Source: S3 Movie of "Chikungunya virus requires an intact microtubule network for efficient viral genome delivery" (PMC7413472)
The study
The authors add chikungunya virus labelled with the lipophilic dye DiD to living BS-C-1 cells (green monkey kidney epithelium) and follow single particles by epifluorescence microscopy at 37°C.

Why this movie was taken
It is an example particle in cells pre-incubated for 2 h with 10 µM nocodazole, which depolymerises microtubules, and kept in the drug. Red is DiD in the virus membrane, largely quenched at the labelling density used; the authors take a sudden (1 to 2 s) more than 2-fold rise in intensity as hemifusion with a cell membrane. The thin line is the computed track, coloured by time from purple (start) to red (end). It is an overlay, not a cell structure. Single panel; the cell and nucleus are not marked. Recorded at 1 frame per s; printed clock 0:00:00 to 0:10:12; playback 15 frames/s. No scale bar is visible.

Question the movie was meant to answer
How does a single virus particle move over time in a nocodazole-treated cell, and does its fluorescence change?

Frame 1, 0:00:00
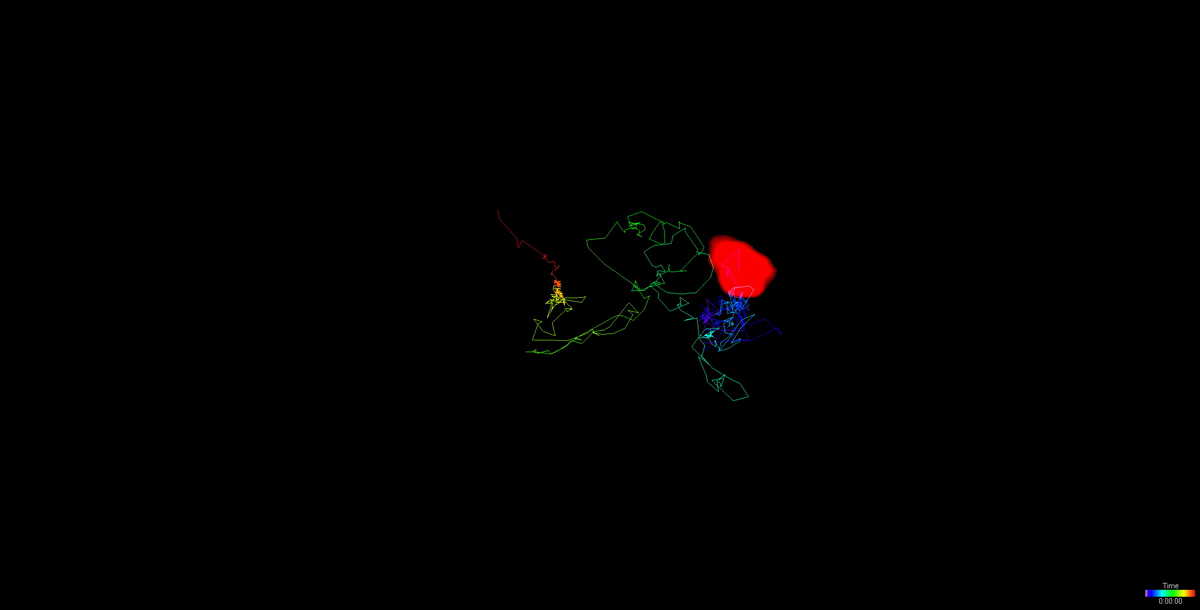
The system is a single chikungunya virion meeting a living epithelial cell, with the DiD in its membrane as the only biological signal. From other work, the virion's E2 spike proteins bind the cell surface and the particle is taken up by endocytosis that needs dynamin. Clathrin is the usual route for alphaviruses, although silencing clathrin did not reduce chikungunya infection of HEK293 or HeLa cells [PMC3265296]. Mild acid in the early endosome then makes E1 drive fusion. When the viral membrane merges with the endosomal one, DiD spreads out, dequenches and brightens abruptly. Normally dynein and kinesin haul endosomes along microtubules in fast, straight runs. Nocodazole removes most of those tracks, so the experiment asks what movement remains (diffusion, actin-based motion, membrane drift, perhaps runs on drug-resistant microtubules) and whether fusion still occurs.

At time zero the particle is one DiD spot with no fusion to report. Its breadth reflects optical blur and display scaling, since an alphavirus is only about 70 nm across, and its saturated centre could hide a moderate brightening. The precomputed track already shows that mobility will vary: a tight early tangle, wider loops and elongated, partly retraced stretches midway, then a second tangle and a final drift away. With no cell outline, I cannot tell whether the virion is still on the plasma membrane or already inside an endosome.

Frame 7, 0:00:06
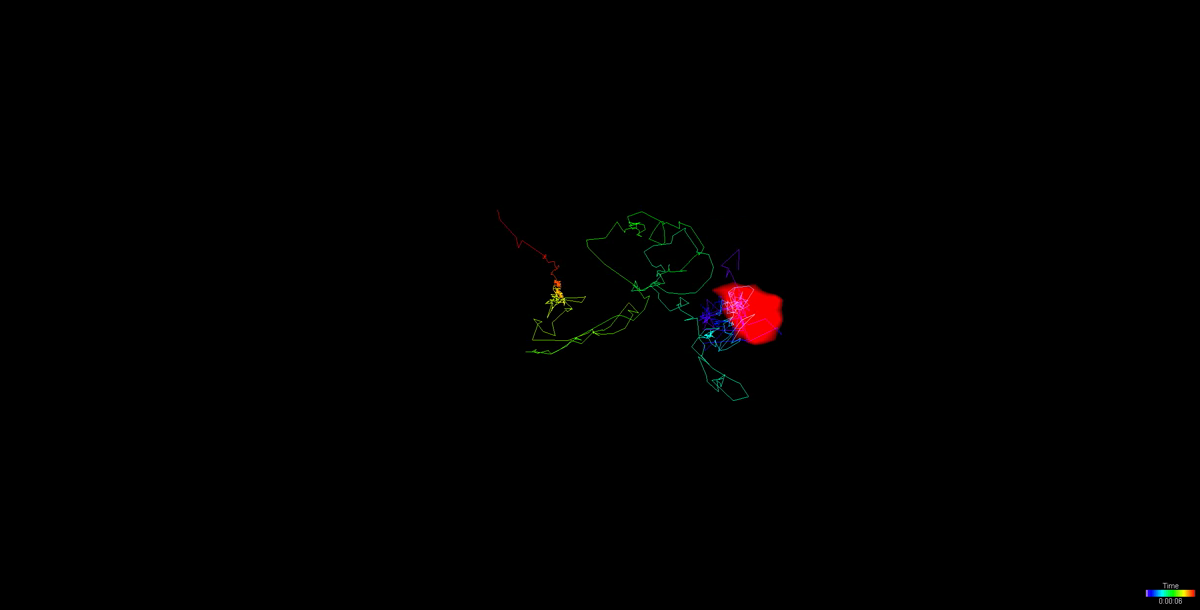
The virion, or the vesicle carrying it, stays mobile despite nocodazole, but its movement is uneven and changes direction. It shifts slightly sideways in the first 2 s and changes position only modestly by 4 s. Most of its displacement then comes between 4 and 6 s, when it turns away from that first shift and moves somewhat less than its own blurred width, into the region of the early tangle.

A step this short does not need a microtubule motor. Confined diffusion, a tug from cortical actin or drift of the membrane beneath the particle could each produce it, and a brief run on a surviving microtubule is not excluded. Sustained travel in one direction would favour a motor; jitter around this spot would favour confinement.

The DiD signal covers a similar area and shows no sudden brightening, so nothing here indicates hemifusion, though saturation limits that reading. Its changing, briefly lobed outline probably reflects motion and noise, since a virion is far too small to resolve.

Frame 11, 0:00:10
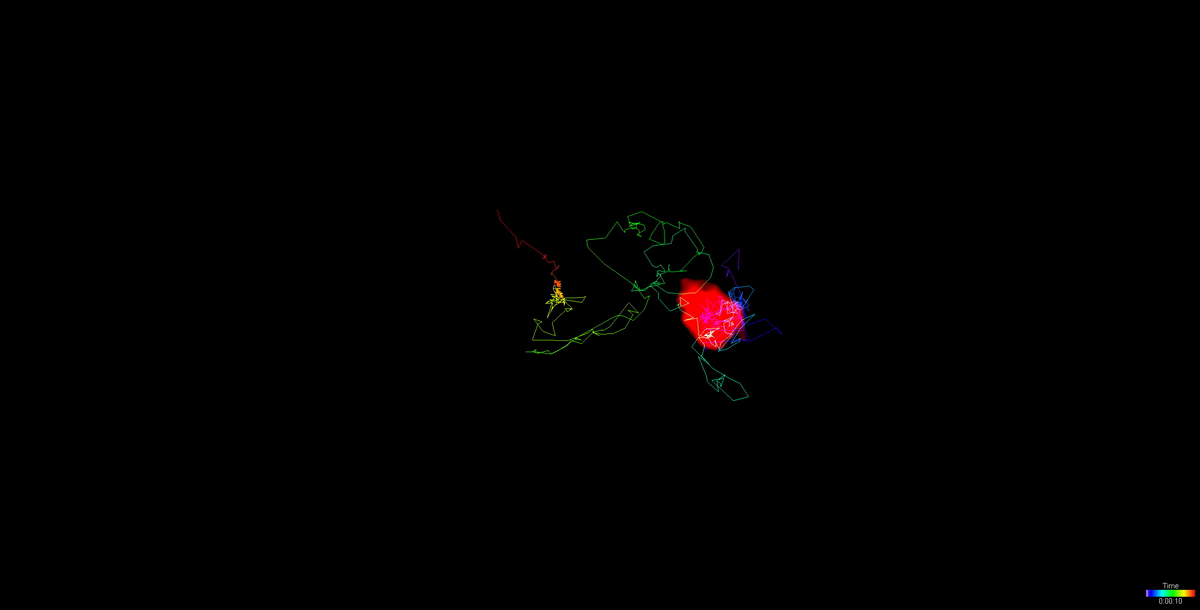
The virion, or its carrier, keeps changing direction rather than travelling along one line, as expected when few microtubules are left to guide it. From 6 to 8 s it makes a modest shift, then from 8 to 10 s it turns back across its path and takes a larger step of roughly half its blurred width. Neither direction persists, which weakens the case for a sustained motor run, though one short pull on a surviving microtubule remains possible.

The particle now lies over a dense knot of early track, so it probably lingers here. A hop between two loosely confining sites, such as gaps in the cortical actin meshwork, would fit, but so would random diffusion or movement of the membrane carrying it.

DiD covers a similar area without a clear jump, so there is still no sign of hemifusion, within the limits of saturation. The more elongated outline need not mean a change in the virion itself.

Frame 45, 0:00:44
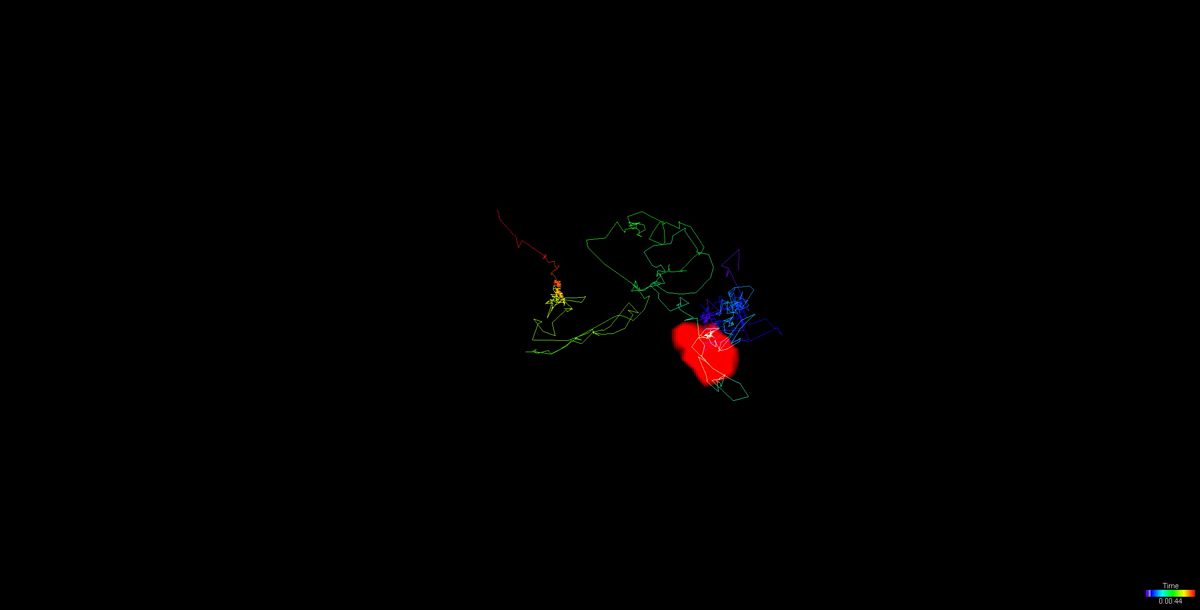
The virion, or its carrier, spends most of this interval trapped in one small patch and then leaves it. From 10 to 40 s it jitters over the early knot of track with no net progress, which bears out the earlier guess that it would linger here. The hold is leaky: by 36 s the particle has hopped aside by about half its blurred width, and by 38 s it is back. It escapes in two steps of about half a width each, sideways by 42 s and then across by 44 s, so that the knot is left at its edge.

Half a minute of jitter with one failed hop and then an escape fits a particle held loosely by a receptor cluster, a forming clathrin pit or a corral of cortical actin. The change of heading between the two escape steps argues against a single run along one surviving microtubule. Diffusion, actin pulling or membrane drift would each suffice.

DiD still covers a similar area, with no sustained jump, so the viral membrane has probably not hemifused, although saturation could mask a rise.

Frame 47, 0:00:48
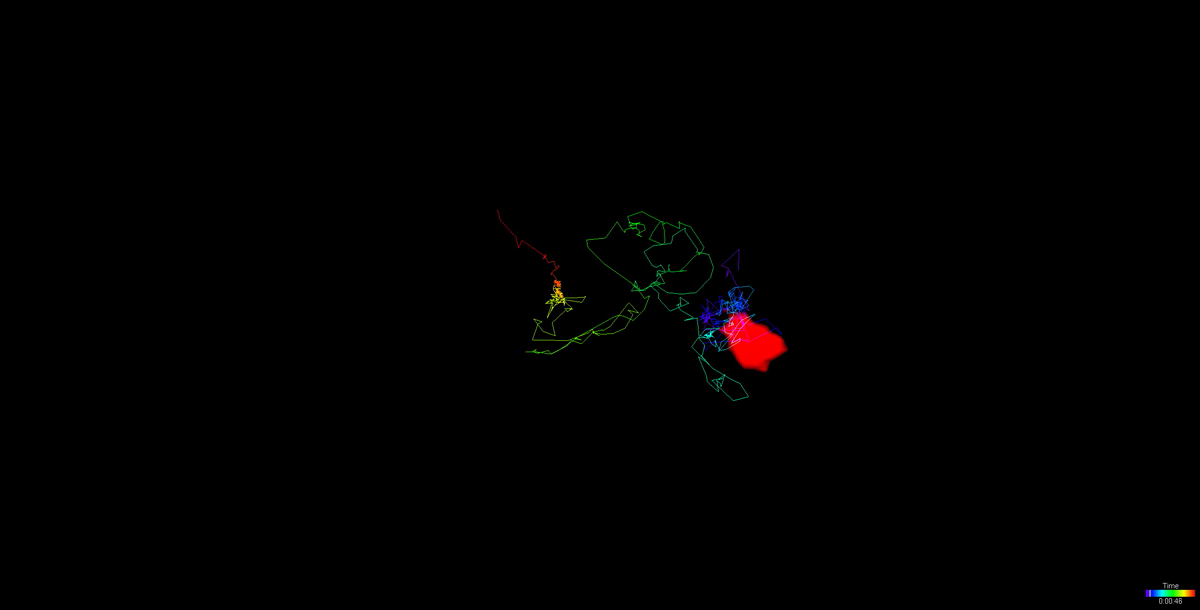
The virion, or the vesicle carrying it, has left its trap and is now in a more mobile phase. Within 2 s, by 0:46, it moves by about three quarters of its blurred width. This is roughly at right angles to its net shift over the previous 4 s and partly reverses the latest step, and the early knot now lies outside it. The early-coloured track here has long, sparse segments instead of tight jitter, which suggests larger steps each second and so weakened confinement.

The sharp turn argues against one continuous run along a microtubule. Release from a receptor cluster or actin corral, followed by freer diffusion or an actin-driven push, would fit. A short pull on a nocodazole-resistant microtubule, or movement of the membrane beneath, is still possible. Greater mobility alone does not show that the virion has been internalised, or that the escape is lasting.

DiD covers a slightly smaller area after the move, the opposite of dequenching, so this change in mobility comes with no visible sign of hemifusion, within the limits of saturation.

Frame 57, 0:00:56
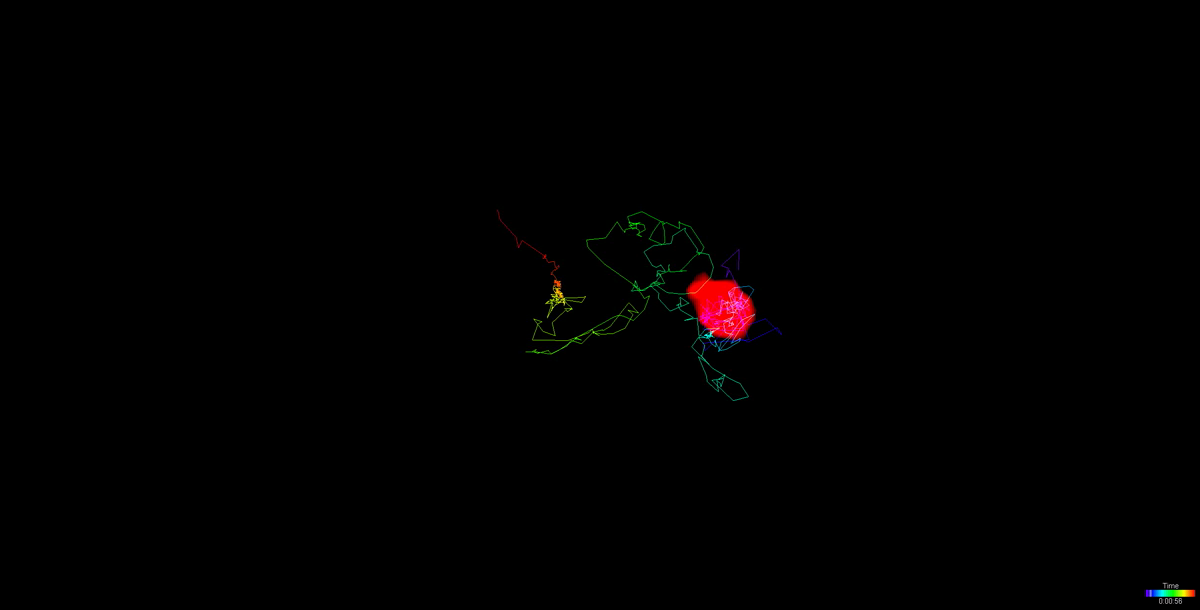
The virion, or its carrier, makes a wide excursion and comes back, so its escape from the first trap was only temporary. It first slips back by about a third of its blurred width, then moves outward by about three quarters of a width by 0:52. It then reverses and returns in 4 s at an even pace, covering about half a width in each 2 s, and ends between the early knot and a slightly later one.

Such reversals fit a particle diffusing freely between short holds, on the membrane or in actin-poor cytoplasm. The return keeps roughly one direction for longer than earlier steps, so an actin push or a short motor run on a surviving microtubule remains possible. The neighbouring later knot suggests it will soon be held again, probably by cortical actin or a receptor cluster.

DiD shrinks somewhat on the way out and regains its former area by the end of the trip, giving no evidence of hemifusion.

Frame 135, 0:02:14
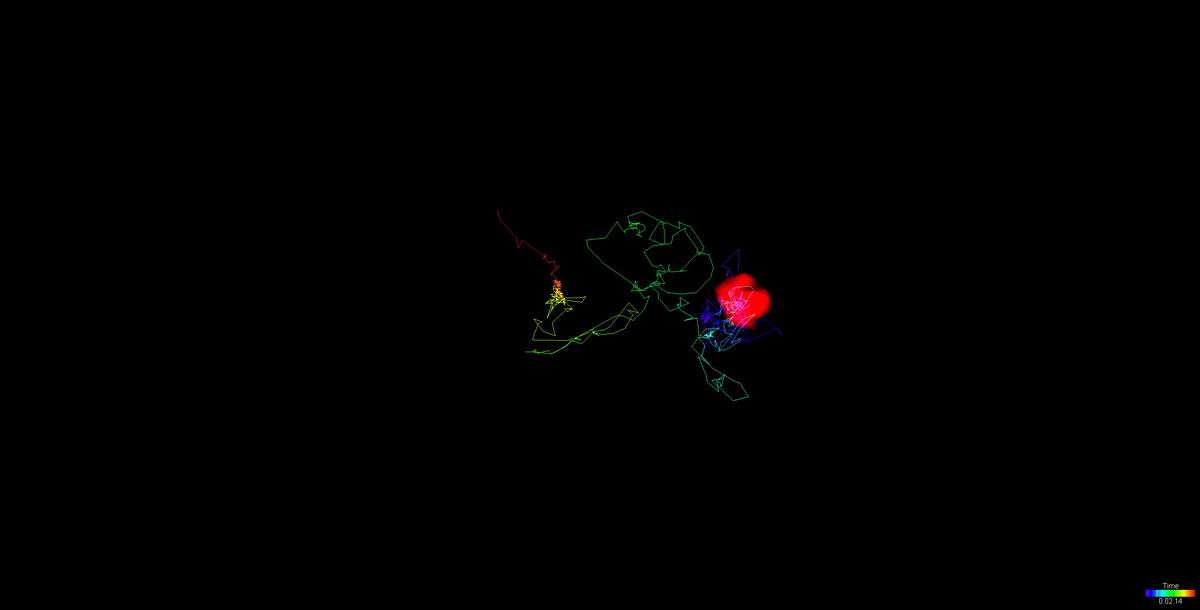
The virion, or its carrier, stays in one small neighbourhood for this whole interval and is then held a second time, as the later knot of track suggested. It first drifts out of the old patch by roughly half its blurred width, until about 1:22. By about 1:36 it has come back by a similar distance, and from then until 2:14 it only jitters over the later knot. In 78 s its net displacement is only about a third of a width.

Repeated returns to neighbouring sites fit loose confinement, probably by cortical actin or a shared receptor-rich patch, with short diffusive hops between holds. Sustained motor transport is not evident, as expected with few microtubules, though sparse sampling could hide brief runs.

The DiD spot does not brighten and ends somewhat smaller, the opposite of dequenching. Bleaching or slight movement out of focus could explain this, so there is still no sign of hemifusion.

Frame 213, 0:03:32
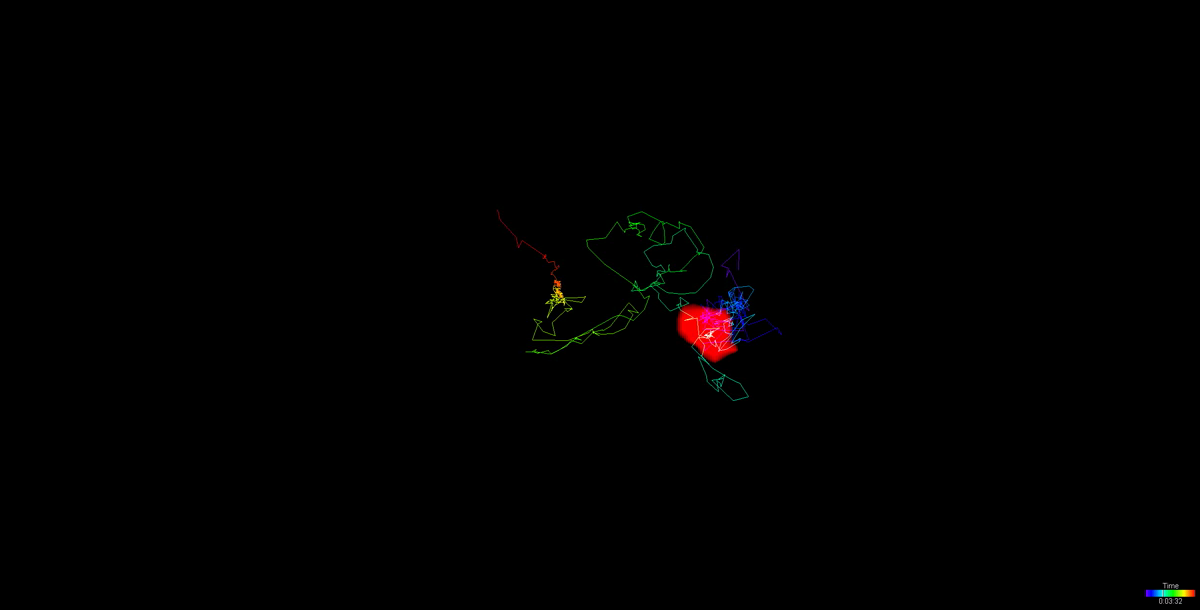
The virion, or its carrier, leaves its second hold and drifts back to the neighbourhood of the first, where it now sits over the early knot and another, later one. It wanders within about half a blurred width until 2:40, then shifts by a similar amount by 2:52. Around 3:00 it becomes briefly more mobile: by 3:02 it has darted aside by about two thirds of a width, and by 3:04 it has come back as far. It then moves off the other way by 3:20 and settles, for a net displacement of rather less than one width in 78 s.

Returning to a site left minutes earlier fits hopping within one small region, probably between actin corrals or receptor-rich patches. The quick dart and immediate return look like a failed escape from such a hold. They give no sign of sustained motor transport, although a brief tug on a surviving microtubule is possible.

DiD shrinks markedly at 3:06 and then recovers to about its former extent. Because it recovers, movement in and out of focus or noise is likelier than bleaching for this dip, and the rebound is not convincing hemifusion, within the limits of saturation. Bleaching may still contribute to the slower decline since the first minute.

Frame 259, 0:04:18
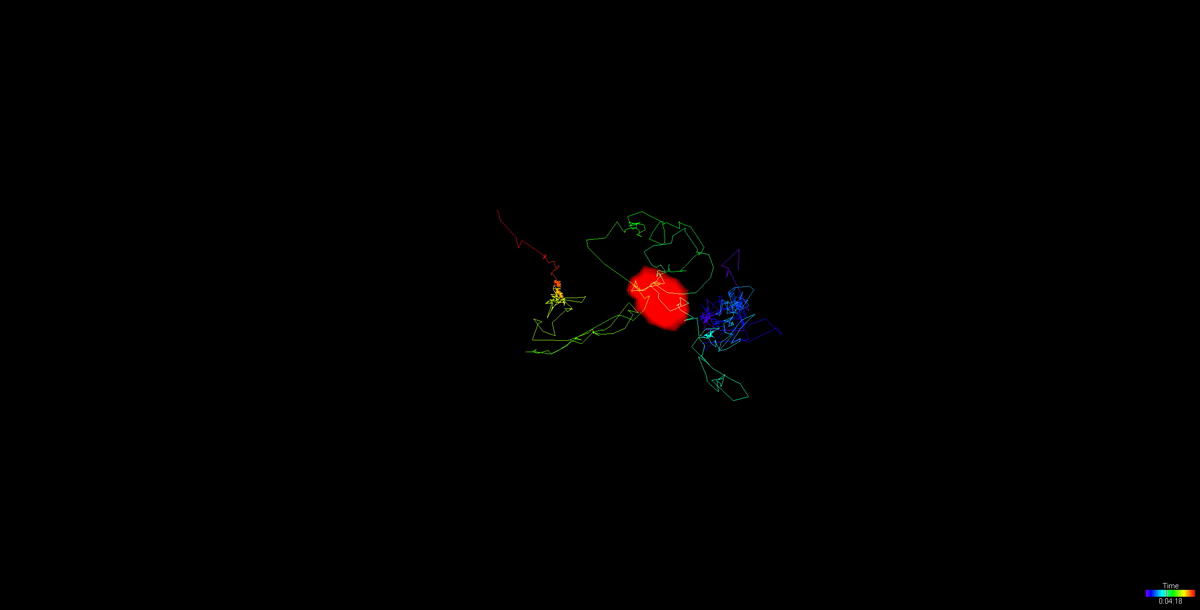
The virion, or its carrier, now breaks out of the small region that held it for over three minutes, after one false start. It lingers until 3:42, then dashes out by about one blurred width in 2 s and reaches its farthest point at 3:46. By 3:48 it has slipped back part of the way, and it hovers there until 3:56. It then returns along a nearly straight course, covering about one and a half widths in 10 s, and passes its starting site just after 4:04. It almost stalls from 4:06 to 4:16 before another step at 4:18, about two widths from where the return began.

The straight 10 s return is the most directed movement so far, and makes an occasional motor run on a nocodazole-resistant microtubule, or travel along an actin bundle, more plausible than before. The outward and return legs meet near the old patch but open into a loop at the far end, so a single shared filament is only one possibility. Weakly confined diffusion or membrane movement could also produce the dash and the stall, and neither filament is labelled.

DiD dims and shrinks during the excursion, at 3:40 to 3:56, and regains a larger extent as the particle returns. A path that tilts through the focal plane, or noise, explains this better than hemifusion, within the limits of saturation.

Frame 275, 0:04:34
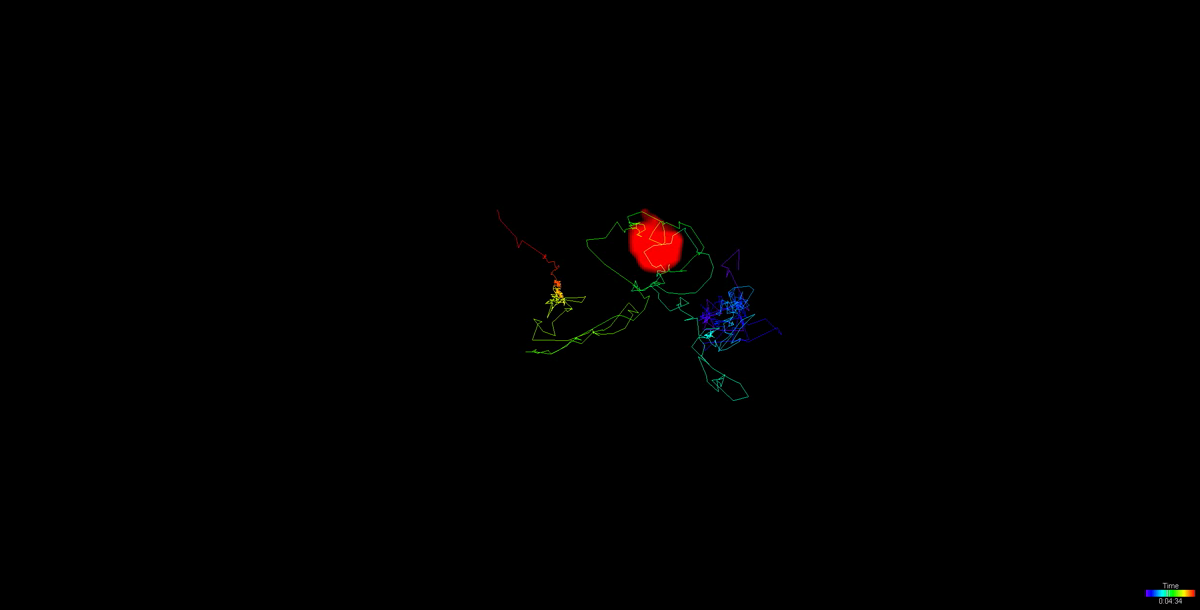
The virion, or its carrier, keeps roughly the heading of its breakout but advances in pulses, ending nearly one blurred width farther from the old patch. It moves on by 4:20, then hovers with small sideways steps over a small tangle of track until about 4:30, making little progress. It covers over a third of a width in the final 2 s, which takes it into the region of the wide looping track.

Stop-and-go progress with a kept overall direction fits a particle that is repeatedly caught and released. Short motor pulls on a surviving microtubule broken by detachment would do this, as would intermittent actin-driven pushes or slow membrane flow. Weakly confined diffusion with brief holds remains possible, since the steps between the pauses are small and the local heading wavers.

DiD covers a briefly larger area at about 4:20, then returns to about its former extent or less. A rise that does not last is not convincing hemifusion, within the limits of saturation.

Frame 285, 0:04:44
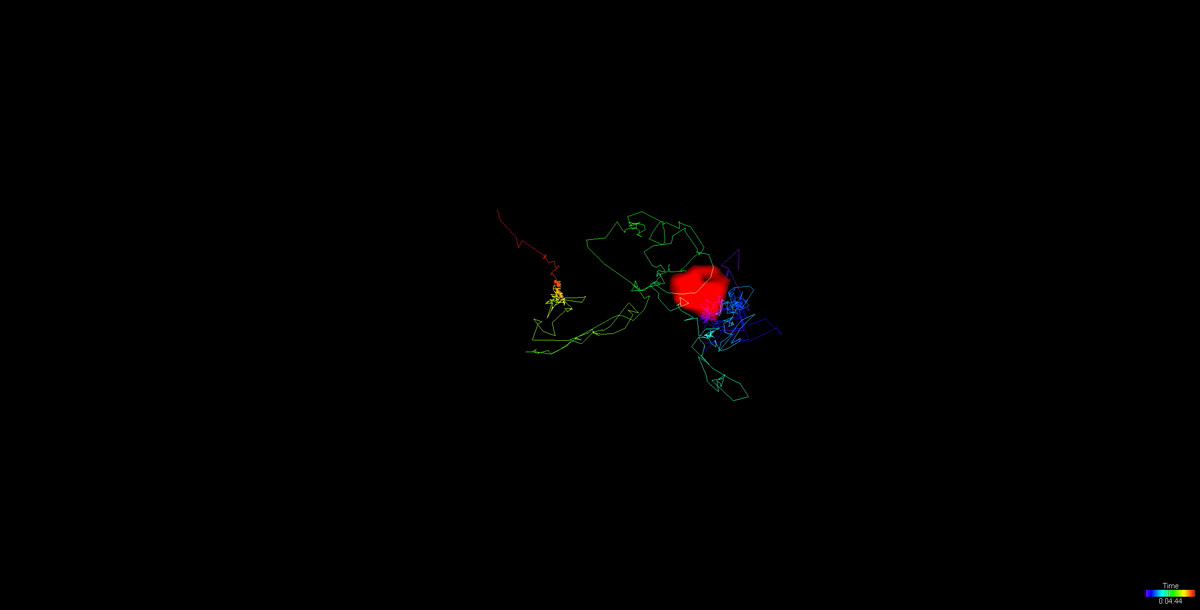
The virion, or the vesicle carrying it, now sweeps round a wide arc instead of jittering or hopping. It covers nearly two blurred widths of path in 10 s at a fairly even pace, with no clear pause. Its heading bends steadily the same way until it has nearly reversed, so it ends only a little over one width from its start, beside the early knot.

Such persistent turning is less like the earlier stop-and-go steps and makes guided movement somewhat more plausible. In other cells some microtubules are stable enough to resist nocodazole [PMC2749942]; a motor run along a bent one could trace this arc, as could a bent actin bundle or local cytoplasmic or membrane flow. Weakly confined diffusion can also loop by chance, and neither filament is labelled.

DiD shrinks and dims at about 4:40, becomes irregular, then regains about its former extent by 4:44. This recovery fits rapid movement or a focus change better than hemifusion, within the limits of saturation.

